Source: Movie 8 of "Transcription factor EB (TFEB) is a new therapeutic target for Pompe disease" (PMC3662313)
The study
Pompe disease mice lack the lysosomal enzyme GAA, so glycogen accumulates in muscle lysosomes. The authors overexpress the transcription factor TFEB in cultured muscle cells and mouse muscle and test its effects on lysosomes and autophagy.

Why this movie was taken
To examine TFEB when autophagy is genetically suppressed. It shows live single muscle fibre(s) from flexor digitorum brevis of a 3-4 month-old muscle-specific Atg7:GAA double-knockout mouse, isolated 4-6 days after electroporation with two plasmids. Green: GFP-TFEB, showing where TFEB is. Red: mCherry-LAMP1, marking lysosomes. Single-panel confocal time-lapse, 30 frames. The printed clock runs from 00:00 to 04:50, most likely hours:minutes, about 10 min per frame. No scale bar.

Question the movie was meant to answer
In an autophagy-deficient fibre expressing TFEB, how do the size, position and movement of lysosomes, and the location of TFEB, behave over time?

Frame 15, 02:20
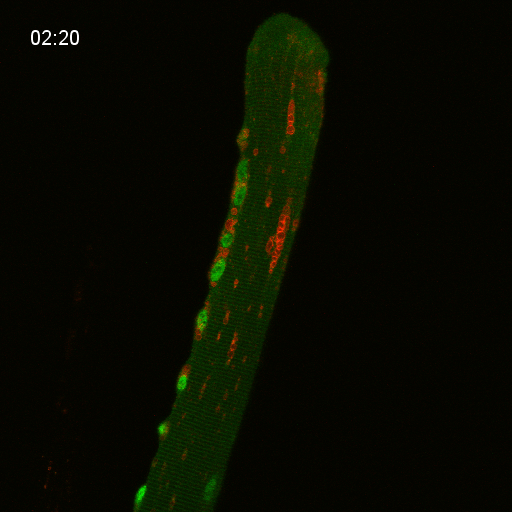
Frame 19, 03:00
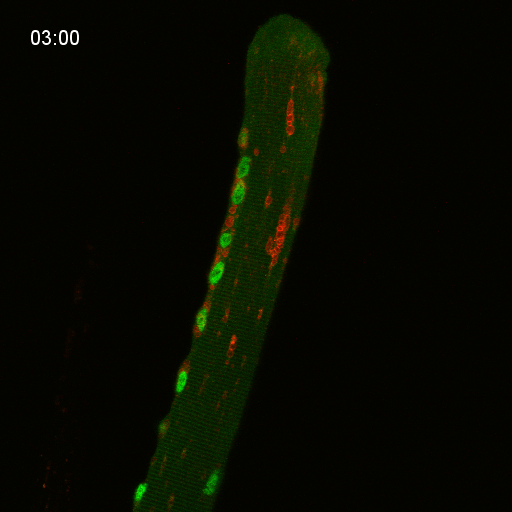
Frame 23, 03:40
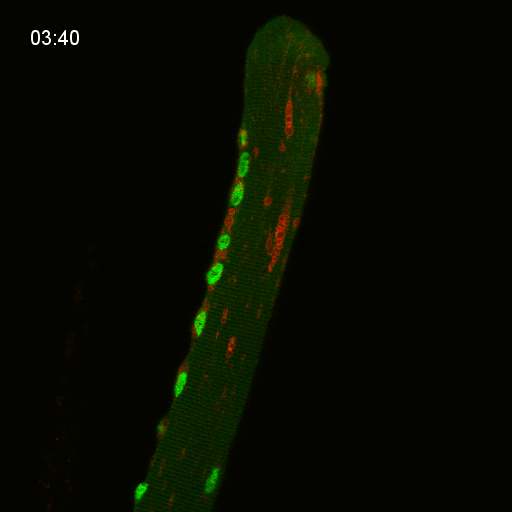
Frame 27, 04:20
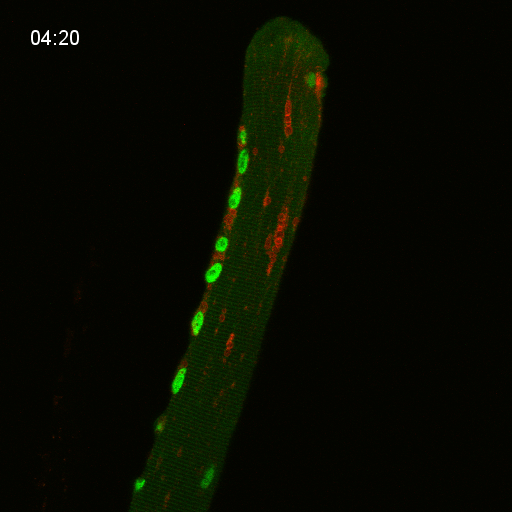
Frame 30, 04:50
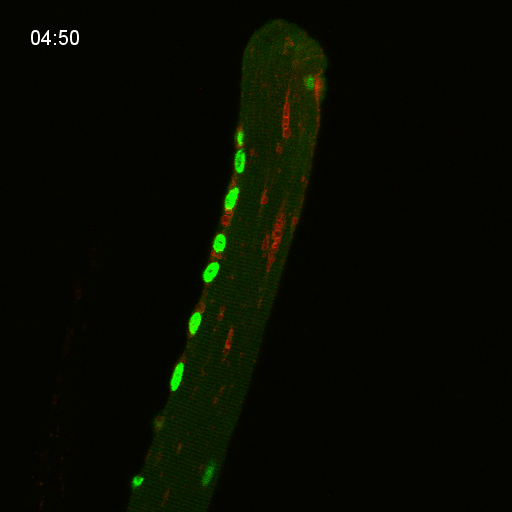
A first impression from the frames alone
A row of myonuclei takes up TFEB almost in unison, with a steep late step. Seen: six nuclei brighten together from 02:20, and the steepest rise falls in the last 10-20 minutes, when sarcoplasmic TFEB drops by about a tenth. Bleaching or a gain change would not move the two pools in opposite directions. Inference: nuclei along this stretch of shared cytoplasm respond to one fibre-level change, such as falling mTORC1 activity, calcium-dependent dephosphorylation or loss of nuclear export. The late step hints at a threshold rather than steady import. Culture depletion or light stress could be the trigger. Saturation hides the true size of the step.

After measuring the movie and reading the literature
Late jump of TFEB into muscle-fibre nuclei
In one stressed muscle fibre the lysosome regulator TFEB gathers in nuclei at staggered times over hours and then jumps up in all ten tracked nuclei within the last ten minutes; two other fibres show a similar jump near a time when the fibre shortens, but whether shortening matters is untested.

What speaks against the finding comes first. The nuclei do not brighten in unison. Nuclei 2-7 pass twice the brightness of the sarcoplasm anywhere from frame 7 to frame 14, and their gains are uncorrelated (0.02 before the last step). Some of the staggering is optical, because the edge bulges into the plane while lower nuclei fade. In the last ten minutes about half of the sarcoplasmic loss is shared by red: green falls 10% and red 6% above background. So the two-pool argument is weaker than it looked.

What remains is a real late jump in brightness. All ten matched nuclei rise between frames 29 and 30, including two that had been fading, and nuclei 2-7 each make their largest median step since frame 25. Small central discs disagree for some nuclei because they are already saturated. Redistribution is the better reading, at about 60%; a single optical section cannot settle it.

Other fibres make such a step credible. In Movie 1 sarcoplasmic green falls 54% in 40 minutes while red rises slightly, four of four matched nuclei rise, and the green later partly recovers. Movie 3 ends with 16% green loss against 3% red, and six of six matched blobs rise. That is three of three GFP-TFEB fibres. Two of two GFP-LC3 fibres show none, but they do not test the cause.

Striations close up near each step. The events share an interval only in Movie 1; the fastest shortening comes one frame earlier in the main movie and about eight frames earlier in Movie 3, and rank correlation is null in all three. A common stress event is thus a suggestion from three fibres. Calcium, energy state, mTORC1 and nuclear export were never measured.

The authors report massive nuclear translocation under hours of imaging, show it at 4 h in Fig 4B and in a detaching fibre in Fig S8A. Fig 6, for autophagy-deficient fibres, measures lysosomes only. Exercise-driven TFEB entry into myonuclei and exit within 20 minutes in HeLa cells are known. What is left as new is the time course: staggered entry, then a step, partly reversed in one fibre.

The decisive experiment is unsaturated z-stacks with free GFP-NLS and a calcium reporter, with a myosin blocker to stop shortening and, separately, calcineurin and mTORC1 manipulation.

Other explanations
1. Focus or geometry change as the fibre shortens: about 35% as main cause of the main movie's late step. For: red also falls 6%, nuclear areas grow, bottom nuclei fade, one optical section. Against: green falls more than red; all 10 nuclei rise, including the two that had been fading; in Movie 1 red rises slightly while green halves. It explains much of the early staggering. 2. Bleaching, gain or display scaling as main cause: about 5%; nuclei and sarcoplasm move oppositely and background is constant. 3. Falling mTORC1 activity, medium depletion or light dose with no role for shortening: about 40% as the trigger; not separable here. 4. Reduced CRM1 export: kinetically possible, untested. 5. Nuclear leakage or dying fibre: Movie 1 continues over 10 h with partial recovery, which argues against it there; main movie and Movie 3 end at the step, so not excluded. Missing tests: z-stacks, unsaturated detection, free GFP-NLS, calcium reporter, inhibitors; none can be run on these files.

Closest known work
Nearest: PMC3662313 (source; opened, Figs 4, 6, S8): same stress-driven nuclear TFEB in the same kind of fibre. Left as new: the staggered rise plus a late step, its size against red, and partial reversal in Movie 1. PMC5241227 (opened by passages): TFEB enters myonuclei after exhausting exercise, cytosol depleted after training, ascribed to calcineurin citing Medina 2015; before/after in vivo, not live timing within a fibre. PMC6098152 (opened by passages): TFEB shuttles and exits nuclei within 20 min on refeeding by CRM1, in HeLa. Not opened, abstracts only: PMC6041281 and PMC12697359, PMC11814421.

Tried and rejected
Fixed-threshold tracking merged early nuclei 1-3 with sarcoplasm; small discs used instead, but these saturate late, so whole-nucleus medians were added. Movie 1 nuclear traces across frames 20-22 failed and one object was the clock; not used. Matching in a check left 4 of 8 Movie 1 and 8 of 14 Movie 3 blobs unmatched, several of them sarcoplasm patches. Single-window striation peaks of 7-10 px were false; pooled windows used. Circular-shift test is dominated by single steps and is not used; rank correlations are null. My first statement that diffuse red was constant in the main movie was wrong: it came from a median rounded to 15; the background-subtracted value falls 6%. Duplicate frames and background change rejected. Unison rejected.

